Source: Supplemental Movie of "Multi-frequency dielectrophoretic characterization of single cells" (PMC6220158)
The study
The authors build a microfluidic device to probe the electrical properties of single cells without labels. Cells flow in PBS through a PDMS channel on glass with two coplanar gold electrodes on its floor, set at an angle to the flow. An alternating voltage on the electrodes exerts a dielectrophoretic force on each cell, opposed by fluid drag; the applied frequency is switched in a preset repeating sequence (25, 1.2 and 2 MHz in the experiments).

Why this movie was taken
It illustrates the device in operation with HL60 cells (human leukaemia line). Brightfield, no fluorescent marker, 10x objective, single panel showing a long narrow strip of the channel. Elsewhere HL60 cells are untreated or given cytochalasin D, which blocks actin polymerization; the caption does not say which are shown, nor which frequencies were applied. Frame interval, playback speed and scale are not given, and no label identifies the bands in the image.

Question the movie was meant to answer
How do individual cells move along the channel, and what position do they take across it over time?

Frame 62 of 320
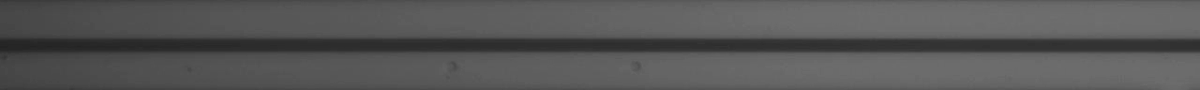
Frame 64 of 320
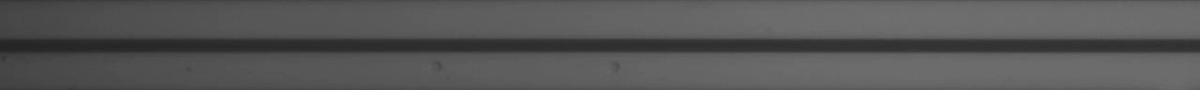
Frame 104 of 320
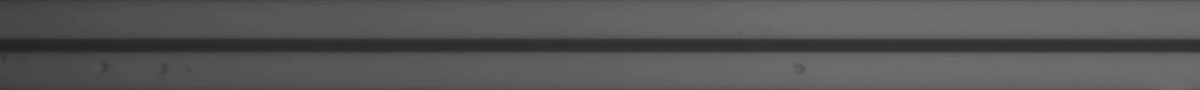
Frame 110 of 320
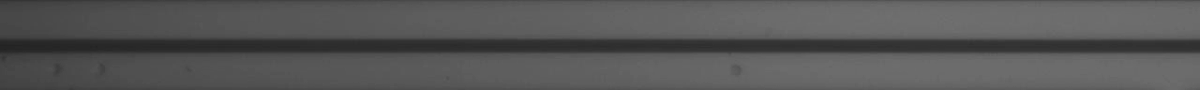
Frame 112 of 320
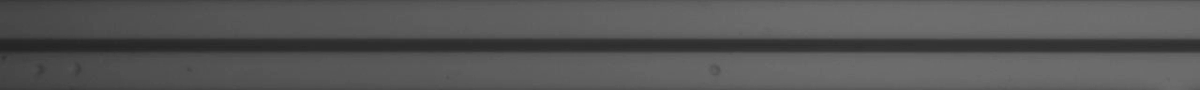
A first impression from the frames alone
Transient forward-speed changes may report a transient loss or gain of electrical lift. Seen: several cells lose up to about a tenth of forward speed while drifting inward, then recover although they stay on the inner track. Some run slightly faster just after an outward turn and ease later. The summary suggested oblique flow as a cause. Inference: a dielectrophoretic force perpendicular to the line should not change speed along the line, so a height change is needed. When a switch weakens repulsion, the lateral push falls below drag and vertical lift falls with it, so the cell sinks into slower flow. As it nears the edge and lateral balance returns, the total electrical force is again set by the same drag, so lift and speed recover. An outward turn should give the opposite sign. This explains a dip that ends while the cell stays inward, and makes forward speed a second readout of the force imbalance.

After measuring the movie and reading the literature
Cells briefly slow when electrical pushing weakens
In this movie all five cells measurable across the switch lost 5-8% of their forward speed when the electrical push weakened and were back near their later speed within about 20 frames, but the cause (a change of height, or uneven camera timing) could not be tested directly.

HL60 cells flow along an angled electrode pair. Negative dielectrophoresis pushes them outward; drag carries them inward. The first reader saw forward speed change around the turns and proposed that electrical lift is lost or gained.

The tests that would prove this come first. Height could not be measured: there is no side view, and contrast gave no usable signal. Frame timestamps are absent. The reader's own test, speed deviation against lateral velocity after removing the factor shared by all cells, came out against the idea: r=0.12, and 0 of 7 cell pairs significant. That correction also removes any response common to all cells, so it weakens the idea rather than killing it.

The observation itself holds. After dividing out only the discrete timing jumps, 5 of 5 measurable cells ran 5-8% slower just after the inward switch than just before it, each with an interval excluding zero. Speed was back to 96-102% of its later value by frames 14-20, while cells stayed inward. For A and E part of the slowness was older. Switches that I read as 1.2 to 2 MHz gave no common dip. The outward claim holds in 3 of 6 cells (B, C, D); A, E and F did not speed up, and E and F later slowed by about 9% and 20%. D tumbles, so its large rise may be inflated.

The cause is untested. Timing cannot explain why D rose 15% while E stayed level in the same frames, and a sideways force cannot change speed along the line, so height change in the 20 µm channel is the likeliest source of those differences. For the inward dip, timing is a strong rival: the early dip is nearly the same factor in paired cells, directly after the longest stall, and later divergence is clear in only 1 of 3 pairs. Uniform rather than quantised steps argue against timing. My simple model gave both required signs clearly in only 4 of 32 settings, and an earlier near-ceiling version gave the wrong sign. Recovery precedes the end of drift in D and F.

The paper plots sideways positions only; Figs 1-4 and the supplement text were examined, but supplement images could not be displayed. Electrically driven height change altering forward speed is already the basis of PMC11679556. What remains new is a small description in one movie. Original timestamps and beads would decide it.

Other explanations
1. Camera timing after the stall (catch-up frames at about 0.92 of the interval), about 40% for a major part of the inward dip. For: near-common factor in the first 6 frames (A-B -0.010±0.017, E-F -0.016±0.009); before/after drops of A, B, C, F agree within noise; the stall is longest at this switch and the 1.2-2 MHz switches, with short stalls, show no common dip; a separate generator and amplifier serve >15 MHz under MATLAB control. Against: other irregular steps are near multiples of 0.5 while the dip steps are uniformly about 0.85-0.97; A then exceeds B by 0.091±0.030. But the same later comparison in E-D (0.013±0.010) and E-F (0.017±0.013) is not significant, so the divergence rests on 1 of 3 pairs.
2. Upward motion (mid-channel cell pushed towards the ceiling slows): favoured for the sustained slow steps of A and F; about 20% for the inward dip. Untested.
3. Pump pulsation: must match the switch in three cycles; about 5%.
4. Rotation moving the centroid: D tumbles, and its speed and contrast oscillate. The +14.6% of D may be inflated. It cannot give same-phase dips in all cells.
5. Oblique flow or tilted line: band level within about 0.4 px; under 5%.

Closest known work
Nearest: PMC11679556 (passages opened). Coplanar electrodes change particle height, and the forward-speed change in parabolic flow reports the sign and size of the Clausius-Mossotti factor. Same principle; differs in a 50 µm channel, electrodes crossed once, and no frequency switching along an angled line.
PMC11674913 (passages opened): DEP imaging cytometer modelling height-dependent velocity and wall drag; perpendicular electrodes.
PMC6220158 (source, opened): lateral position only.
PMC7366698 (abstract only): slanted planar electrodes; forward speed not checked.
The 2013 DEP spring paper (ref 23) was not found and may contain height data.
Left as new: only the description of forward-speed transients at frequency switches in the angled device, in one movie.

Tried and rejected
The first reader's correlation test, run with shared-factor correction: negative. Focus and contrast as a height measure: no switch-locked change common to cells. Brightness as an independent clock: none; the electrode band is steady within about 0.1 px. Shared frame jitter between cells: r 0.04-0.23. Null windows away from switches: 85, overlapping, range 0.93-1.34 including A's real slowing and down to 0.93 in F, so not used for a p value. First model of near-ceiling cells gave the opposite sign to the inward dip. My earlier statement that ceiling-riding cells must speed up on losing lift is withdrawn: some ceiling settings run 1-4% slow early in the inward phase relative to its end. My earlier statement that A and E drops were unclear is replaced by the direct test.

